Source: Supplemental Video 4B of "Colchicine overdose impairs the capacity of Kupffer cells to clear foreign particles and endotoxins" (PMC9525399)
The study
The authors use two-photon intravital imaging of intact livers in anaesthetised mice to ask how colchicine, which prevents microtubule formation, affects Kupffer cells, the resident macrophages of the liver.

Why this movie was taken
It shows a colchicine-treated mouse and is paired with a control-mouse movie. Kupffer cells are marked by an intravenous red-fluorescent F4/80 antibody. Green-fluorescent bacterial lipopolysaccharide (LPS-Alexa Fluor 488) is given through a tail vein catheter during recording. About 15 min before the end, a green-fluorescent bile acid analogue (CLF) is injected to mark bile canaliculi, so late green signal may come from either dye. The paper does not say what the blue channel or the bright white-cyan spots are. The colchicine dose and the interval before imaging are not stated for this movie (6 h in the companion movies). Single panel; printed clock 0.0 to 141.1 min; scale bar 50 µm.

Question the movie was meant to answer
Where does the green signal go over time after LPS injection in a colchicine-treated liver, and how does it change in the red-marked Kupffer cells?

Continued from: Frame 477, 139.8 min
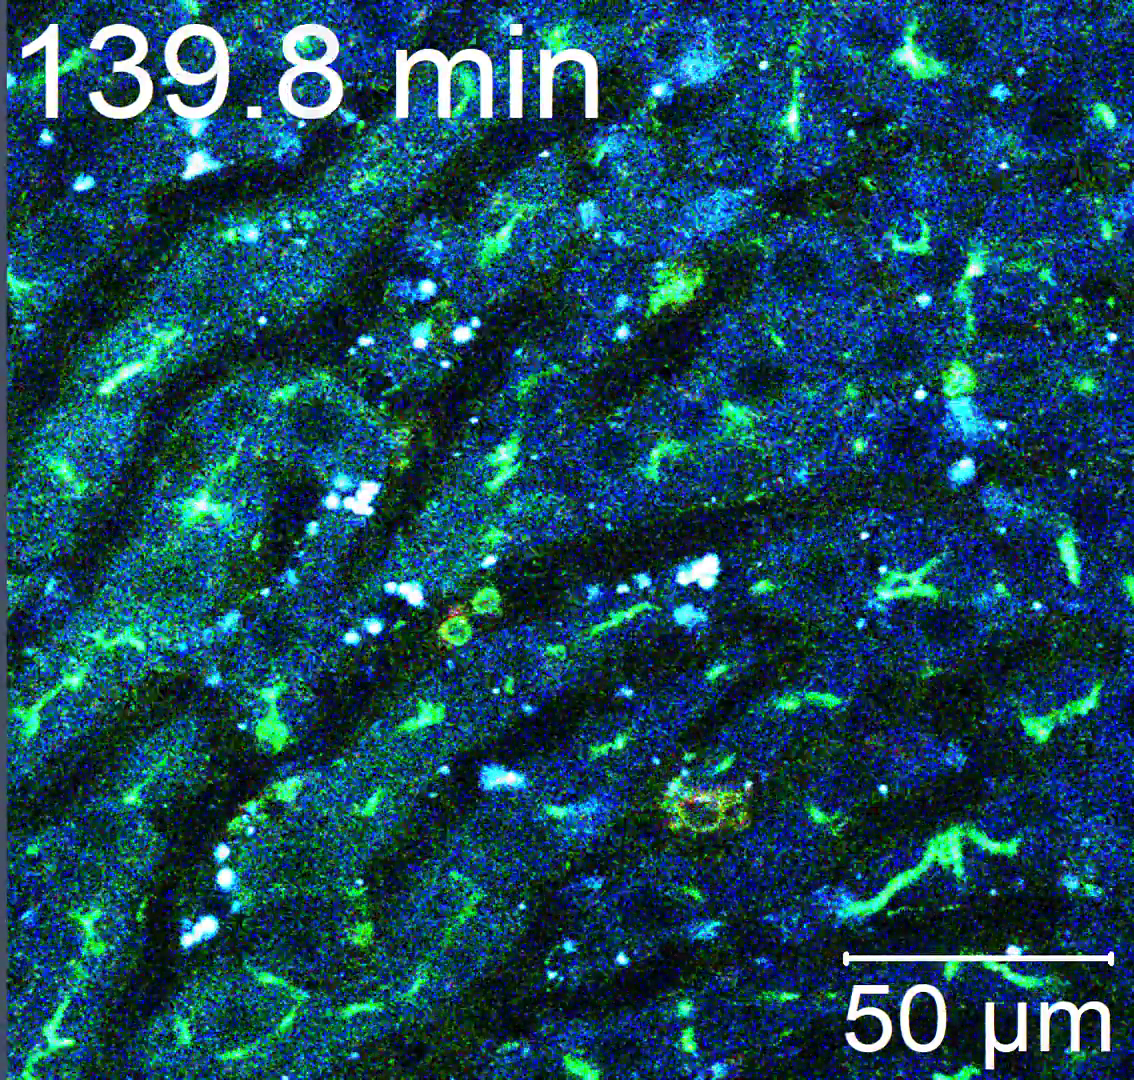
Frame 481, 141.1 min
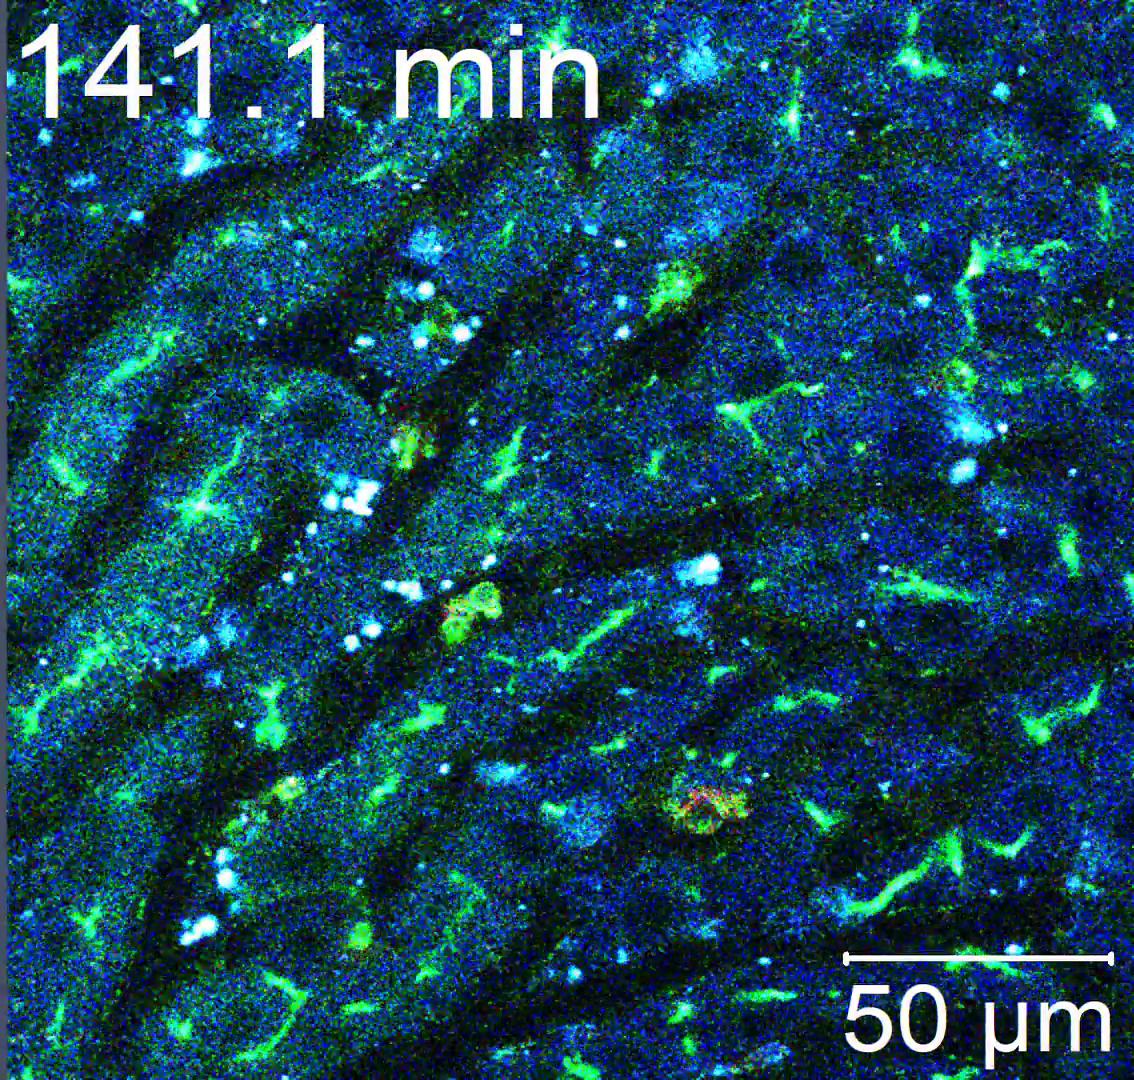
The liver is in a holding state as the recording ends: hepatocytes keep CLF in their canaliculi while some haze remains in the left plates, and Kupffer cells keep their LPS. Sinusoids stay dark. Canalicular branches on the right appear and vanish as the focal plane alternates, with 140.8 min closely matching 139.8 min, so no new secretion or remodelling can be claimed. The bulge at the plate tip persists.

The rounded pair ends as one joined, lobed body carrying both F4/80 and LPS, which favours a single Kupffer cell with lobes or vacuoles. Its shells were still separate at 140.4 min, so the narrowing I read as possible mobility is probably a slice effect. The large lower cell keeps F4/80-rich material around a dark core.

Overall, LPS went mainly into stationary Kupffer cells, unevenly and over about an hour, with some along sinusoid walls, some in a crawling cell, and a good part of the early signal left in the blood. Before CLF there was at most a trace at canalicular sites. Colchicine prevented neither capture nor bile secretion here; whether it altered their rate or the hollow Kupffer morphology needs the control.

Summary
Liver sinusoids carry blood past Kupffer cells, which capture LPS, and past hepatocytes, which move bile acids into canaliculi. At 0.0 min, F4/80-marked Kupffer cells held only a few bright inclusions. LPS reached the sinusoids at 0.7–1.4 min and peaked there by 4.8 min. The upper Kupffer cell gained LPS by 4.1 min, was heavily loaded by 16–19 min and rose slowly to about 59 min. The large lower one gained until about 79 min. Plasma LPS fell only partly: about two-thirds of the peak rise remained at 19–39 min and over half at 119 min. The Kupffer cells then largely held their load. From 113 min an LPS-loaded cell crawled along the lower-right sinusoids, reaching the image edge at about 133 min.

CLF entered at 122.5 min, 18.6 min before the end, and spread through most sinusoids by 122.6 min. Hepatocytes took it up by 123.1 min, and most sinusoids were dark by 124.1 min. Canalicular segments appeared from about 123.4 min, first on the right, and formed a branched pattern by 127.4 min. The left plates emptied more slowly. At 141.1 min canaliculi held CLF and Kupffer cells kept their LPS.

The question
LPS passed from sinusoidal blood mainly into Kupffer cells. Their signal shifted from F4/80 alone toward F4/80 plus LPS, quickly in the upper cell (4.1–19 min) and slowly in the large lower one (to about 79 min), and then persisted. F4/80 bleaching exaggerates this shift. Some LPS also lay along sinusoid walls; hepatocytes showed no clear gain, and sites later marked as canaliculi only a trace by 117–122 min. The later vascular, hepatocyte and canalicular signal is almost certainly CLF (122.6, 124.1, 141.1 min).

In the paired control movie, measured the same way, F4/80-positive cells are elongated and cover about 3.5 times the area. LPS in their F4/80-positive parts levels off by about 20 min, against roughly an hour here. Canalicular LPS before CLF is clear there, about four times the trace seen here. Plasma LPS persists in both. These differences fit slower, smaller Kupffer uptake and less biliary LPS after colchicine, but there is one animal and one field each, few cells, and focus drifts, so they do not prove that colchicine is the cause.

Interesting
1. An LPS-loaded cell with little F4/80 crawled about 130 µm in 20 min (113–133 min), at up to 10 µm/min or more. It is probably a neutrophil or monocyte; the motion is fairly certain, apart from a short stretch hidden by CLF arrival, and the identity is a guess. Smaller F4/80-rimmed bodies also moved away from Kupffer cells (21–23 and 31–35 min), perhaps shed pieces or monocytes. Ly6G and CD11b labelling would tell.

2. Some Kupffer cells carried LPS shells, often 6–7 µm across, around dark cores (59–141 min). These may be vacuoles, lobes, nuclei or engulfed or attached cells. The recurring hollow shape is fairly certain, its identity is not. Z-stacks with nuclear, membrane and lysosomal dyes, in control and treated mice, would tell.

3. CLF handling differed across the field: left plates kept more haze and right plates showed canaliculi sooner. Hepatocytes near the upper Kupffer cell filled late, peaking at about 125.8 min, beside a channel that carried LPS at 1.4 min but little CLF at 122.6–124.1 min. A local fall in flow probably explains the last; zonation or transporter levels could explain the rest. Zonal markers, flow tracking and transporter staining could separate them.

4. LPS dots and dashes recurred along some sinusoid margins, especially at 79–119 min, suggesting endothelial uptake or wall binding. I am moderately confident, though thin Kupffer cell processes remain possible. Endothelial labelling, or Kupffer cell depletion before LPS, would test this.

